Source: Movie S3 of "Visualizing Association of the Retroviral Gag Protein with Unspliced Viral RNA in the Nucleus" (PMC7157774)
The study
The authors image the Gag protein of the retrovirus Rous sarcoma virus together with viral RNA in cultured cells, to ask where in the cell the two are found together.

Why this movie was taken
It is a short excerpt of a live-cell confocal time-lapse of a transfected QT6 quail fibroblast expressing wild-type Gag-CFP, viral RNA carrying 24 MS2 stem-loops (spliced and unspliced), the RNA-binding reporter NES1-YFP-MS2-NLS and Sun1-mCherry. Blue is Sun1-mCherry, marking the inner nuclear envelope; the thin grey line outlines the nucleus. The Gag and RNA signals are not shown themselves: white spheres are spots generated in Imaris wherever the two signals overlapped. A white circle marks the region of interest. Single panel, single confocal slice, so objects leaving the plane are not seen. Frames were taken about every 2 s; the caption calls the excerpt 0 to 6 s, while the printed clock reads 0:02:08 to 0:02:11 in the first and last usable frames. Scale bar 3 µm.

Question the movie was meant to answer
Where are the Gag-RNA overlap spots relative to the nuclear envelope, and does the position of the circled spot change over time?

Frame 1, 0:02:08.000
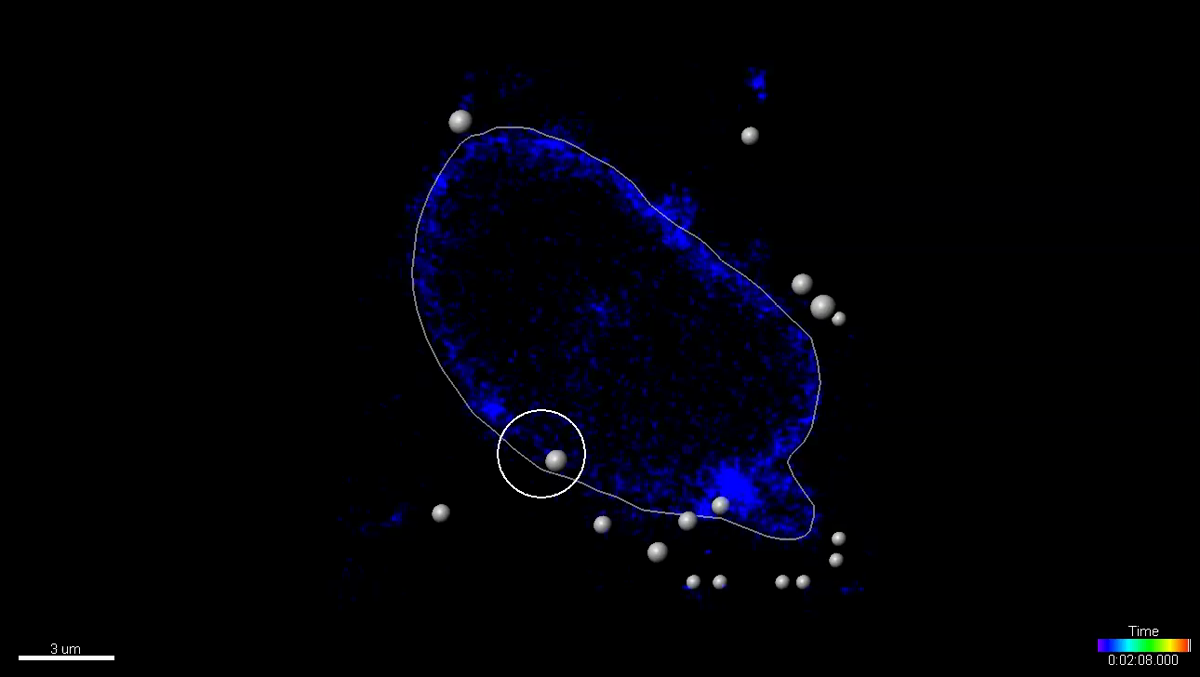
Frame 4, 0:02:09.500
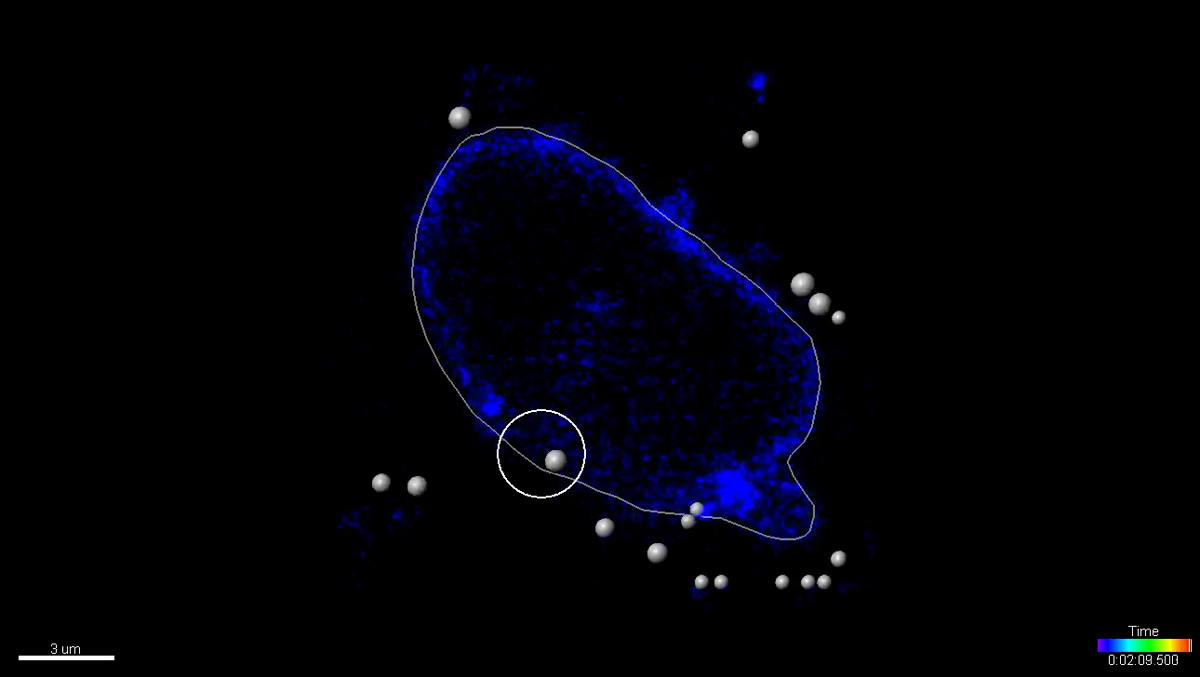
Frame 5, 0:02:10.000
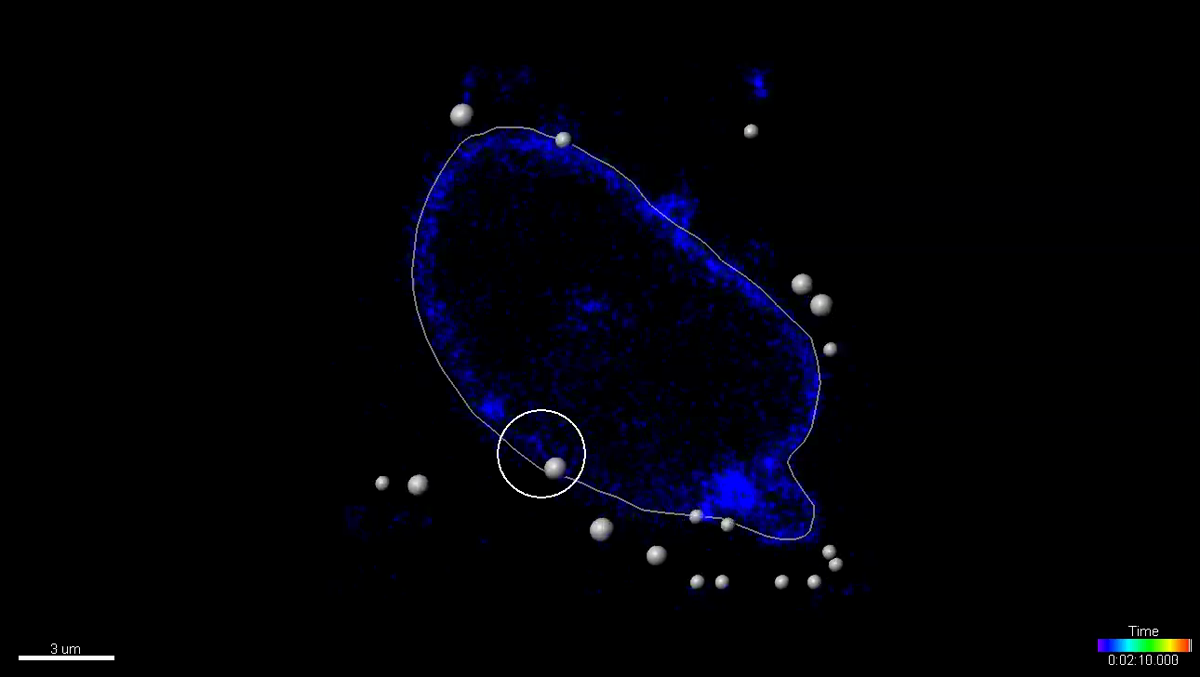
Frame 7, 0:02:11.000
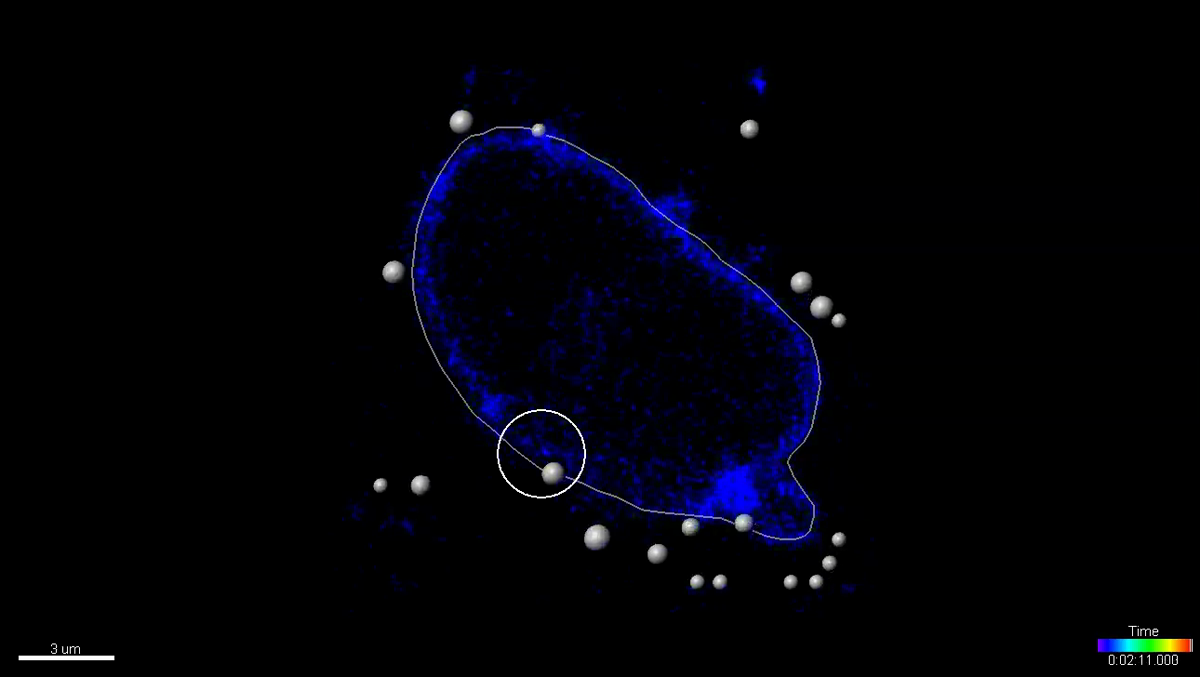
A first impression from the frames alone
Several complexes on one flank, not only the circled one, shift away from the nucleus by a similar amount. Frames: by eye, the circled complex, the nearest cytoplasmic complex and the mean position of the two overlaps by the Sun1 patch each end about 0.4 µm further outward. The circled complex and its cytoplasmic neighbour end at nearly their starting separation. The Sun1 patches and a larger complex between these sites barely move. Inference: this could be a local flow or deformation of the envelope and nearby cytoplasm, a burst of export, or coincidence among a few particles of uncertain identity. If it is local flow, the circled movement is weaker evidence for export, so this unselected set is a useful control.

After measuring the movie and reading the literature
Apparent shared outward drift is a marker artefact
Computer-drawn spots beside one nucleus seem to shift outward together, but in the raw images only the circled virus complex clearly moves: the main Gag clump of its one neighbour stays put while the RNA signal overlapping it changes.

When a viral particle seems to leave the nucleus, one asks whether everything around it moved too. The first reader saw several white spheres on one flank shift outward by about 0.4 µm and suggested local flow, which would weaken the export reading. The decisive test, correlating all tracks over 10.5 minutes, cannot be run on the published files. What follows is one cell and one neighbour, with two further excerpts as checks.

The sphere shifts are there. The circled sphere moves (-0.11, +0.39) µm and its cytoplasmic neighbour (-0.17, +0.40) µm. The pair by the Sun1 patch is not a track: one member steps up to 1.07 µm between time points, among faint overlaps near a saturated RNA blob.

Movie S1 shows the raw signals of the same frames. The neighbour is an elongated Gag body whose main lobe stays within 0.6 px while its sphere slides 13 px; masked registration agrees and recovers an imposed shift. Its weaker lower lobe seems to shift up and left, which is not outward. Swapping channels between time points locates the cause: with Gag frozen and RNA changing, the overlap still slides 6.8 of 9.1 px; with RNA frozen and Gag changing, it stays put. Shifts this large are ordinary: 26-41% of surrogate RNA windows give 9 px or more, and in a second cell 5 of 8 linked spheres shift at least 0.4 µm in varied directions.

The circled particle is different. Its Gag moves 12 px and its RNA 13 px downward, together, while the field shifts at most 2 px and the Sun1 rim beside it -3 to +1 px in y. The shared shift repeats in 0 of 2 other excerpts.

Some measurements lean the other way. The blue Sun1 patch registers 3-5 px downward, and RNA texture below the circle shifts with low correlation. RNA under the neighbour is above cytoplasm, so real RNA or bleed-through may contribute. What appears to be the same body jitters only 0.21 µm in the later excerpt. At loose thresholds the circled overlap is also shifted by RNA change alone.

The paper reports the circled movement and shows it in Fig 2B; its spots come from a filtered colocalization channel. A later paper from the laboratory again describes Gag-RNA egress. Seen: marker movement over Gag that does not move outward. Untested: why the RNA signal changes. Nothing here proves passage through a pore; it makes the flow objection unlikely in this excerpt.

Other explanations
1. Local flow or envelope deformation (about 4%). For: two spheres share a vector; blue Sun1 patch 3-5 px downward; low-correlation RNA texture shift below the circle. Against: neighbour's main Gag lobe, the between complex and the nuclear Gag cluster do not move outward, and the Sun1 rim by the circle moves -3 to +1 px; 0 of 2 other excerpts repeat it.
2. Stage or registration drift (<1%): field shift 0-2 px in all channels.
3. Burst of export (about 1%): the neighbour is outside throughout (0.89 -> 1.32 µm) and the pair has no stable identity.
4. Real RNA rearranging on a fixed Gag body (about 5%). For: RNA drives the overlap change and lies above cytoplasm there. Against: RNA registration within the body is incoherent (r = 0.32-0.37) and surrogate windows shift as much.

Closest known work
PMC7157774 (source, opened): same cell, circled movement read as export; no analysis of neighbours.
PMC12421996 (opened): same laboratory, live RSV Gag condensates at transcription bursts, again describing vRNP egress, with focus control to limit drift. In the passages read, no test of collective shifts or overlap-marker jitter.
PMC7696413 and PMC9537521 (openings only): HIV-1 Gag at transcription sites; directional mRNA export.
Left as new: only a technical caution for this movie. One search for overlap-centroid artefacts found no direct match, but the principle is general image-analysis knowledge.

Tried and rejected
First registration was biased to zero by the static outline and circle; redone masked with positive controls. First outline fill failed; redone (106 µm²). A Gag x RNA centroid in a fixed box did not reproduce the neighbour sphere (537.8, 531.4, 534.3, 534.1); the thresholded connected component did, so the rebuild depends on method. At threshold 60/90 one time point gave no overlap. S6 Gag near the S7 circle is diffuse: its centroid moves 2.5 px in x (about 0.06 µm) while the sphere moves 0.42 µm; this is too coarse to judge that particle. Spheres pinned at y = 581 ignored. The full 10.5 min time-lapse and original Imaris channel are not available, so the correlation test over all tracks could not be run.

